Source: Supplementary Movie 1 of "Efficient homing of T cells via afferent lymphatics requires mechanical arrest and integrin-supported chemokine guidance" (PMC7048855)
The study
The authors inject immune cells directly into the afferent lymph vessel that drains to the popliteal (behind-the-knee) lymph node of mice, and study how the cells behave in the subcapsular sinus, the lymph-filled space under the node's capsule, and how they get from there into the node.

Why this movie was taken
To watch material arrive in the node during the injection itself. It is live epifluorescence imaging through a stereomicroscope, shown in greyscale, in successive parts with text labels. The material injected is 4-5 x 10^4 CD4 T cells activated in vitro, either untreated or fixed with paraformaldehyde (PFA) to block active cell adhesion, or 6 µm fluorescent latex beads. The opening title card announces the T cell injection; the last frame is labelled 6 µm latex beads. The exact order of the parts between is not stated. Bright signal should be the injected fluorescent cells or beads; the dye used for the cells here is not stated. Frame interval and scale are not given.

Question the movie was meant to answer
How do untreated cells, fixed cells and beads move and distribute as they enter the node, and do they differ?

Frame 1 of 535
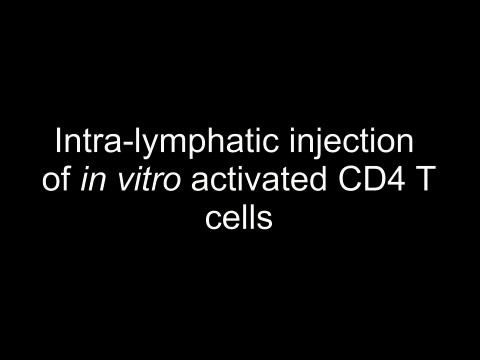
The popliteal lymph node filters lymph draining from the mouse's lower hind limb. Afferent lymphatic vessels pierce its capsule and open into the subcapsular sinus, a thin lymph-filled space lined by lymphatic endothelium and patrolled by macrophages, some of which reach through the sinus floor. From there lymph runs on through the medullary sinuses to the efferent vessel. Small solutes can enter the conduits, but anything as large as a cell is held in the sinus unless it crosses the floor or is carried onward. In other work, dendritic cells and T cells arriving this way use chemokine guidance, notably through CCR7, to leave the sinus for the parenchyma.

Activated CD4 T cells carry integrins and other adhesion receptors, so they could grip the sinus walls on arrival. Alternatively, flow and the narrowness of the sinus could decide where they stop. Fixed T cells keep roughly the size of a cell but cannot adhere actively, and 6 µm beads are inert and fairly rigid, so comparing the three separates active adhesion from passive transport and trapping.

No tissue is in view yet: the title card announces only the intralymphatic injection of in vitro activated CD4 T cells, so the state of the node and its flow cannot be judged.

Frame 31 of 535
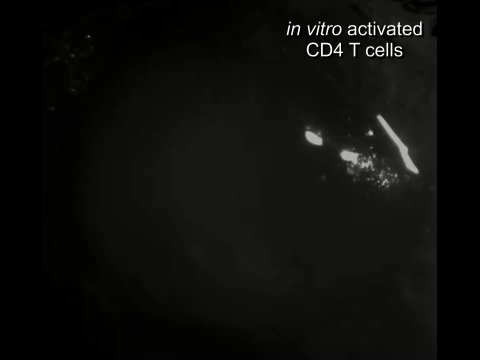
The activated CD4 T cells have begun to reach the node, if the bright material is the injected cells. It falls into two states: densely packed, in a straight, slightly kinked streak and two compact plugs, and dispersed, as a loose cluster of separate points beside one plug. The streak is probably a cell-filled stretch of afferent lymphatic, although a loaded injection needle could look similar. The plugs may be cells crowded in vessel branches near the capsule, and the loose points are probably individual T cells spreading from there into the subcapsular sinus.

The faint rounded body beside them is probably the node, and nearly all of it is still unlabelled, so the cells seem confined near their likely point of entry. A sparse group of points on the far side lies beyond the node's outline, so these are more likely autofluorescent tissue, or material already outside the node, than cells held in its sinus. With only this one view of tissue, neither flow nor arrest can be judged, and packing alone does not show adhesion.

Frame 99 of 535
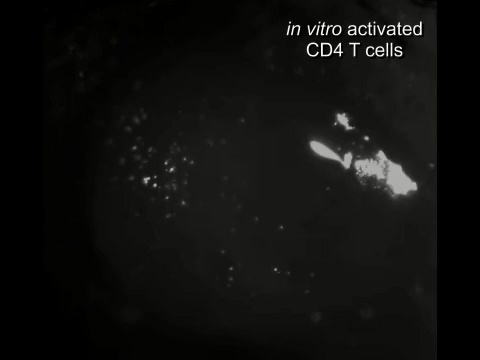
Activated CD4 T cells are accumulating near their likely entry point, while a minority travel across the node and lodge far from it. The loose cells beside the plug thicken into a dense mass that merges with the streak, which shortens and breaks up at one end. That deformability favours a cell-filled lymphatic over the needle considered earlier. The farther plug also lengthens until a narrow neck reaches its neighbour, perhaps cells filling a vessel segment around a valve.

Scattered single cells appear first along one margin of the node, then build up as a cluster on the side opposite entry. Several marginal cells hold nearly the same positions from soon after arrival, so they have stopped while others keep arriving. Lymph and injection flow probably carried them through the subcapsular sinus, since reaching the far side this early suits transport better than crawling. Adhesion, slow local flow or a narrow sinus could each hold them, and crowding at entry may be mechanical; the fixed cells should help separate these.

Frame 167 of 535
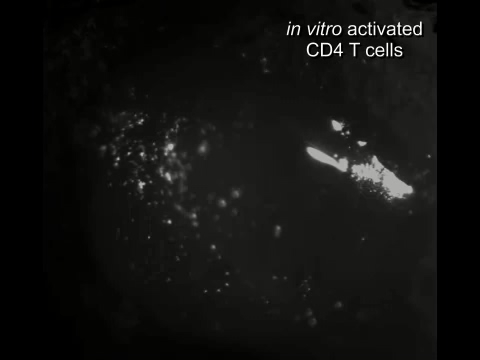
Activated CD4 T cells keep collecting far from their entry point, while the packed mass near entry barely changes its outline. The far cluster becomes denser and spreads into a band curving along the node's margin, and the region between band and entry stays sparsely occupied. Cells probably pass through that gap quickly and stop in the distant sinus, where flow may slow or the space may narrow.

Stopping is not always final. One bright cell arrives as a short streak, halts for about ten frames, leaps roughly three cell widths toward the middle of the node between one frame and the next, halts again, leaps a similar distance and then stays. Complete halts broken by sudden leaps suit a cell dislodged and re-lodged by pulses of flow better than steady crawling. Other stops last: several marginal cells stay put through most of the interval, and a second cell appears beside an isolated one and remains there. This shows retention, not whether integrins or simple wedging cause it.

Late on, outer cells sharpen as inner ones blur, so a focus shift exaggerates the final increase, though the cluster was already filling. Entry into the parenchyma cannot be judged, and the entry mass is too bright to count.

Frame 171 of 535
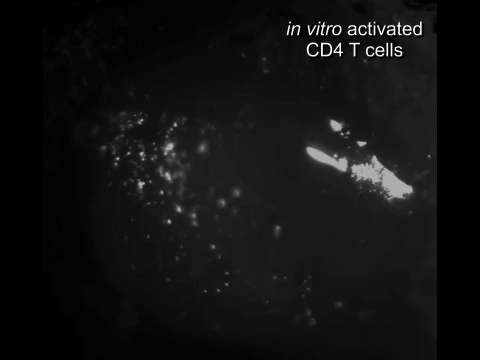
Two activated CD4 T cells probably arrive and stop abruptly in the distant band. At its inner edge, a cell that had already stopped appears as a faint oblique smear because it lies out of focus; the smear briefly changes shape, then its place doubles in brightness and becomes a compact point that holds still. A little further into the band, a faint spot more than doubles in brightness between one frame and the next and then stays constant. Neighbours of both points neither move nor sharpen, so refocusing is an unlikely cause, and a bright cell coming to rest on or beside each earlier one fits better.

No cell is seen travelling to either place, so each probably came with the lymph within about one frame interval. Nearly all other cells keep their positions, and the packed entry mass is unchanged. The band therefore seems to grow by adding cells to a stationary population. A sudden stop fits integrin-mediated capture, but also wedging in a narrow part of the sinus or against arrested cells; this interval cannot separate them.

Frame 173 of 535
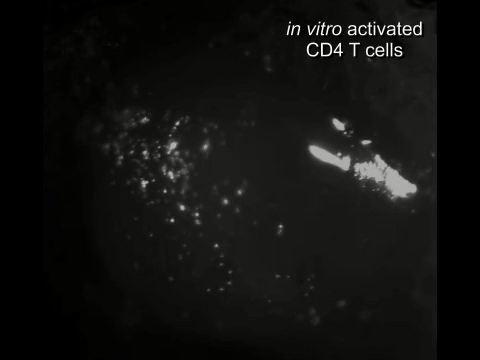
The activated CD4 T cells stay where they stopped, and I see no convincing new arrival, departure or crawling. The distant band, the scattered marginal cells and the packed entry mass all shift together by a small amount while keeping their spacing, so the node or the view moved, not the cells within it. Cells that remain in register with the tissue and with each other through such a shift are probably held against the sinus walls or wedged there, not floating free in lymph, although the interval is too short to exclude slow crawling.

Cells toward the middle of the node sharpen as those at the outer edge of the band blur, the reverse of the earlier focus change. The inner spots that seem to brighten are therefore the same cells coming into focus. This strengthens the view that the arrested population lies over a range of depths, as expected along a curved subcapsular sinus, but still does not show whether any cell has crossed its floor.

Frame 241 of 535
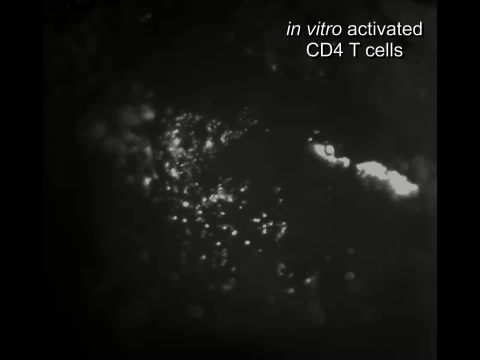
The activated CD4 T cells packed near entry are moving on, and more cells are lodging in the distant sinus. The plug nearest the node first swells to about twice its area. A side strand of cells meanwhile links the upstream mass to a separate clump beside the plug, and this clump then fuses with the plug into one broad sac. The sac next shrinks to a thin, broken remnant while the mass upstream stays packed. This filling and emptying supports a compliant lymphatic segment, perhaps where two branches join and bounded by a valve, and injection pressure or vessel contraction could drive it. The round outline left in the remnant may be a trapped bubble.

As the segment empties, new cells gather along the inner side of the band and around a pair that had already stopped, so discharged cells probably supply this growth. Refocusing sharpens inner cells but cannot explain points where none were visible. Many earlier cells keep their places, yet a few bright ones appear and are gone soon after, so arrest is not universal. The crowding at entry was therefore at least partly reversible, which argues against firm adhesion of all those cells.

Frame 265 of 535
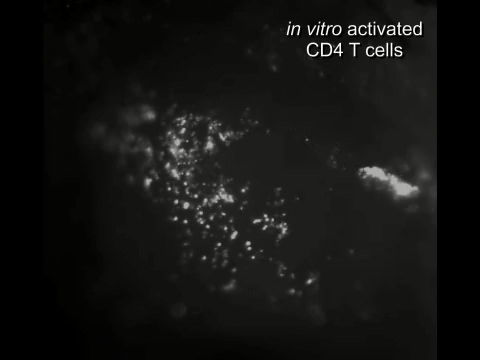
The vessel segment next to the node finishes emptying, and some activated CD4 T cells lodge among those already stopped in the sinus. The remnant clears from its node-facing end first, then the round body and the short chain of cells behind it disappear, leaving only a few faint points. Downstream clearing fits flow sweeping out loosely held cells, with a minority retained in the vessel. The round body stays bright after its surroundings clear, so a clump of cells is now as plausible as my earlier bubble.

A thin oblique streak briefly crosses the inner group of cells, probably one cell blurred by fast transport. Afterwards that group gains cells, and a new one settles beside a solitary cell that had long been still. Arrest next to earlier arrivals fits local trapping or shared adhesive sites. Most of the distant band holds its places. The upstream mass now empties too, losing over a third of its packed area from the end facing the node, so it is probably releasing cells toward the sinus faster than the injection replaces them.

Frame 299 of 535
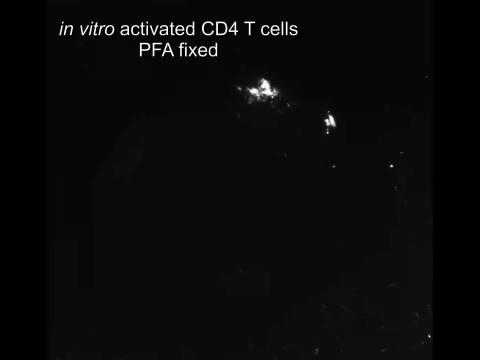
The injection of untreated cells ends here, and the movie turns to PFA-fixed cells, presumably in another node. Fixation crosslinks their proteins, so these cells cannot activate integrins, crawl or respond to chemokine. Lymph flow can still carry them, and they can wedge or stick passively. Fixation also stiffens cells, so a difference from untreated cells need not come from adhesion alone.

The fixed cells already form one large, ragged clump and a smaller one, with a few single cells scattered beyond and sparse points farther off. The clumps probably mark cells crowded in afferent vessel branches or where these open into the sinus, as the untreated cells did early on. Clumping therefore does not require active adhesion, though fixation itself can make cells aggregate. A very faint rounded outline may be the node, and its interior is almost free of signal. This is a first view, so the lack of a distant band may reflect timing rather than failed retention.

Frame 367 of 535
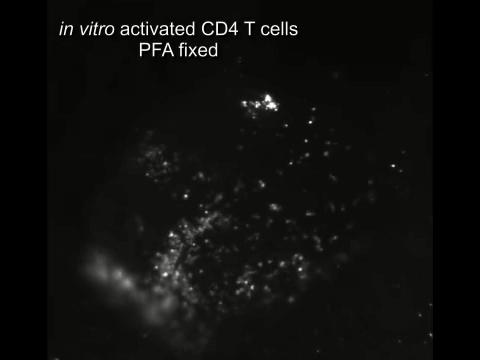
PFA-fixed CD4 T cells are now carried deep into the node, and many stop there although they can neither crawl nor activate integrins. They appear first as a loose group on the side opposite the clumps, then spread along that side and build a dense arc, with a separate patch forming later. An isolated cell near the arc holds its place as others gather, so some arrests last. Retention far from entry therefore does not require active adhesion; flow, narrow sinus spaces and passive sticking can suffice. This supports timing as the reason no distant deposit was seen at first.

The smaller clump empties early, and the larger loses about a third of its bright area over the same stretch, while a stationary single cell nearby does not dim. After that the larger clump barely changes although the arc goes on thickening. The clumps therefore probably fed part of the first wave, and later cells came mainly from upstream; crowding of fixed cells is partly reversible too. Beyond the arc, a blurred streak brightens steadily; it may be cells in a deeper sinus or leaving by an efferent vessel. The fixed cells seem more scattered than the untreated band, but node orientation, flow and cell stiffness could contribute.

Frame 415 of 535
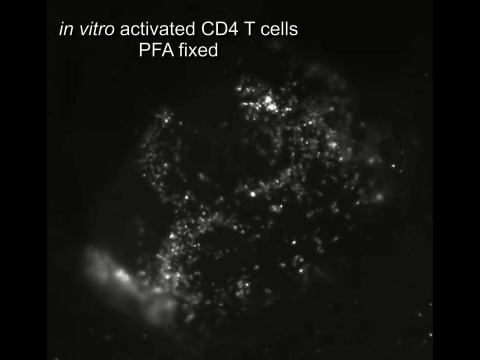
PFA-fixed CD4 T cells now enter a second sector of the node, the side nearer the persistent clump, which had held only scattered cells. The first wave appears abruptly, then cells fill in more gradually toward the outer margin and along a chain reaching inward. At the chain's inner end, one very bright cell or small aggregate arrives and stays put. The clump does not shrink, so the new cells probably came from upstream, and a changed flow path or a fresh push of injection could explain the switch.

The earlier arc largely holds its place, but about half of the cells in the space it encloses are gone by the end, while a similar number have appeared at other points there. Passive retention is therefore firmer in some places than others, and sparse areas may exchange cells, although focus could hide some. Deposits now border rounded, nearly empty areas; these may be places where the sinus is too thin or its flow too fast to hold cells, perhaps over bulging follicles. The distant streak keeps brightening, ever more slowly, and nearly doubles its bright area, so cells probably still reach a deeper sinus or an outflow path there. Some sharpening near the patch is probably refocusing, but it cannot explain the new sector.

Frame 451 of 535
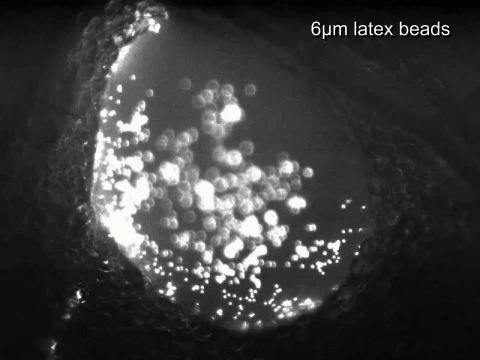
The fixed-cell injection ends here, and the movie turns to inert 6 µm beads, which have already spread over much of a node whose smooth outline stands clear of the surrounding fat. Beads have no integrins and cannot crawl, so flow must have carried them here. They crowd most densely along one margin, extend along the adjoining edge and over the middle of the node, and leave the opposite sector almost empty.

Beads at the lower margin are sharp, while those toward the middle widen into defocused discs, as expected if they lie in a shell over the node's dome. This is the clearest support so far for the material lying in the curved subcapsular sinus. A beaded line in the fat outside may be an afferent lymphatic, which would place the crowded margin near entry, but that is a guess. Clumps form here without living adhesion, though one view cannot show whether the beads have stopped or are still spreading.

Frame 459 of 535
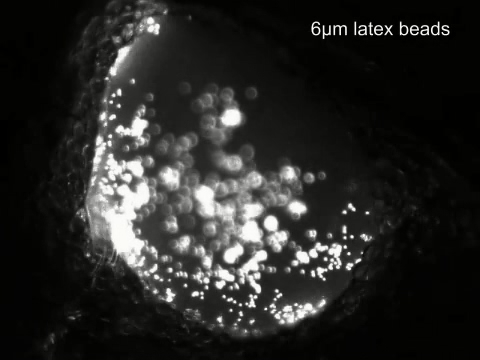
Most of the beads have stopped, while a few more are carried across the node to join them. Inert beads in the middle and along both margins keep the same neighbours through a small shift of the whole node, so passive trapping or sticking is enough to hold them. New beads then appear abruptly beside those at the margin opposite the crowded one, at the tip of the central group and along the lower edge. A smear also brightens in the central group and may be beads still moving. This suggests a pulse of flow. As it happens, the fat at that opposite margin is pushed outward while fat beside the crowded margin moves little, so the node broadens by about 1%, as expected if injected fluid distends the sinus.

Just before this, the crowded margin bulges outward as a pale, streaked area with fine lines running into the fat. It is probably an afferent vessel mouth or sinus distended by inflow, with beads blurred by fast transport, although stretched fibres could look similar. This modestly supports entry there. The haze drops across the whole image in a single step before the bulge, which is a change of exposure or display and not loss of beads; it then begins to rise.

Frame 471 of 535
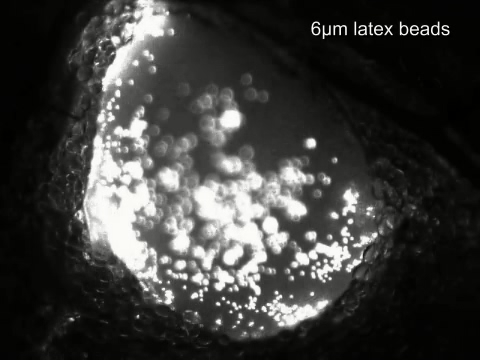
The injection still drives beads through the sinus, and flow sorts them into fast lanes and places where they lodge. Short streaks lie roughly along the lower margin in the nearly empty lane between two deposits, and then are gone. They are probably beads blurred by their own motion beside neighbours that stay put. This is the clearest sign yet that a sparse gap can be an open flow path that retains little, as I guessed for the T cells.

Elsewhere beads stop: the deposit on the far margin thickens, isolated beads settle in the previously empty sector next to it and hold there, and more pack at the upper end of the crowded margin. The pale bulge there fills with signal, which fits continued inflow through a distended vessel mouth or sinus. Haze and surrounding fat also brighten, so scattered light or exposure exaggerates the central merging, but not the new separate beads. Trapping inert beads needs no adhesion receptors.

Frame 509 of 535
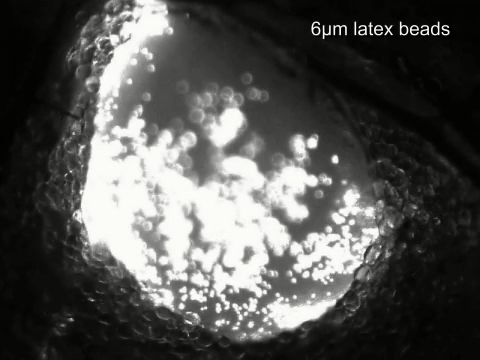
Beads now pile onto beads that have already stopped, so the sinus is clogging in places as the injection continues. An oblique band of beads forms between the crowded margin and the central group and soon joins them, filling space nearer the likely entry. Elsewhere a clump thickens toward the centre, and a new bead or two settles beside one that had stopped alone only shortly before. Stopped beads probably narrow the sinus and catch later arrivals, and the same mechanical process could explain why T cells lodged beside earlier arrivals.

Fat on opposite sides of the node moves apart slightly, so the node broadens by about another 1% as it fills, which fits fluid and beads entering faster than they leave. Filling is quickest early and then slows, though the far-margin deposits still thicken late. The defocused beads near the empty sector mostly keep their places, and that sector stays almost clear, so flow probably delivers little there. Narrow dark gaps persist between clumps; they may be open lanes or places blocked by strands crossing the sinus. Glare and rising haze exaggerate the merging, so bead numbers cannot be read from brightness.

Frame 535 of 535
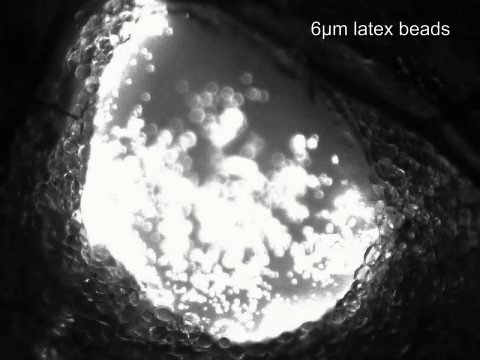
Beads now collect mainly at the far and lower margins, while deposits nearer the likely entry hold their outlines. The lower-edge deposit thickens inward and spreads steadily along the capsule, and gaps between beads at the far margin fill in. Glare merges neighbours, but cannot alone explain this lengthening. The sinus is probably seen edge-on there, so beads overlap in depth as they pack.

Brief short streaks recur in the lane between these deposits, probably beads in transit, so lymph still flows there although its borders are closing in. Isolated beads at the edge of the empty sector stay put and almost none join them, which fits poor delivery to that sector.

Across the three parts, untreated cells, fixed cells and beads all travel far and lodge in patches, so flow and passive trapping can account for much of the early distribution. Differences in pattern may reflect stiffness, dose or node anatomy; active adhesion could still add to T cell arrest, and entry into the parenchyma was never visible.

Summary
Afferent lymph carries material into the popliteal node's subcapsular sinus, where cells and particles either travel on or lodge. Times are frame numbers because the interval is not given.

Activated CD4 T cells first crowded in what is probably the afferent lymphatic (31). By 99–171 many had crossed to the far side and stopped in a band along the margin, though one stopped cell was moved on twice before it stayed (103–123). The vessel segment nearest the node swelled, fused with a neighbouring clump and then emptied as more cells lodged (173–265); the mass upstream lost over a third of its packed area at the end (241–265).

PFA-fixed cells also started as clumps (299), which partly emptied as cells lodged in a distant arc (by 367). A second sector then filled (by 415), while about half the cells in the space within the arc were replaced. Inert beads were already widespread at 451. They kept arriving as the node broadened slightly (454–509), streaked through a sparse lane (461–466) and piled onto stopped beads, thickening deposits to the end (509–535).

Flow therefore probably delivers material to patches where narrow spaces, passive sticking or earlier arrivals hold it. Active adhesion may add to T cell arrest, but no crossing into the parenchyma was seen.

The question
The movie answers this partly. All three materials are carried far across the node, and many stop in patches with sparse regions between them: untreated cells at 99–265, fixed cells at 367–415, beads at 451–535. Fixed cells and beads cannot adhere actively, so flow and passive retention are sufficient for this early pattern. Untreated cells can also be dislodged and lodge again, so a first stop need not be firm adhesion.

The patterns do differ. Untreated cells form a marginal band, fixed cells an arc and then a second sector, and beads cover much more of the node. With apparently one node per condition, and unknown timing, bead dose and flow, these differences cannot be assigned to adhesion. Speed, adhesion strength and later entry into the parenchyma remain unanswered.

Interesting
First, T cells filled a vessel segment, which roughly doubled in area, merged with a second clump and then emptied (173–265). In other work, mouse popliteal afferents carry many valves and most of the collectors contract spontaneously (PMC12714131), so a valve or contraction may meter cell entry, though injection pressure could do the same. I am confident of the filling and emptying, but unsure of the cause. Imaging labelled vessel walls and valves at controlled pressure, with contraction blocked, would test this.

Second, beads streaked along a lane between stationary deposits (461–466, 521–523), so sparse regions can be flow paths. I am fairly confident for this lane, less so for the T cell gaps. High-speed tracking of dilute beads alongside a soluble lymph tracer would separate fast lanes from undelivered sectors.

Third, new arrivals often lodged beside earlier ones, clearest in beads (471–509), while the node widened by about 2% overall (454–509). Stopped material may narrow the sinus and redirect flow as pressure distends it, so dose itself could shape distribution. My confidence is moderate, because shared sticky or narrow sites and glare could mimic the first, and tissue movement the second. Injecting graded doses, or two colours in sequence, and comparing positions with chance would test it.

Fourth, one untreated T cell halted, leapt and halted again (103–123). Flow pulses probably moved it, but a single cell is slim evidence. Counting such leaps in untreated and fixed cells under matched flow would show whether active adhesion strengthens the hold.

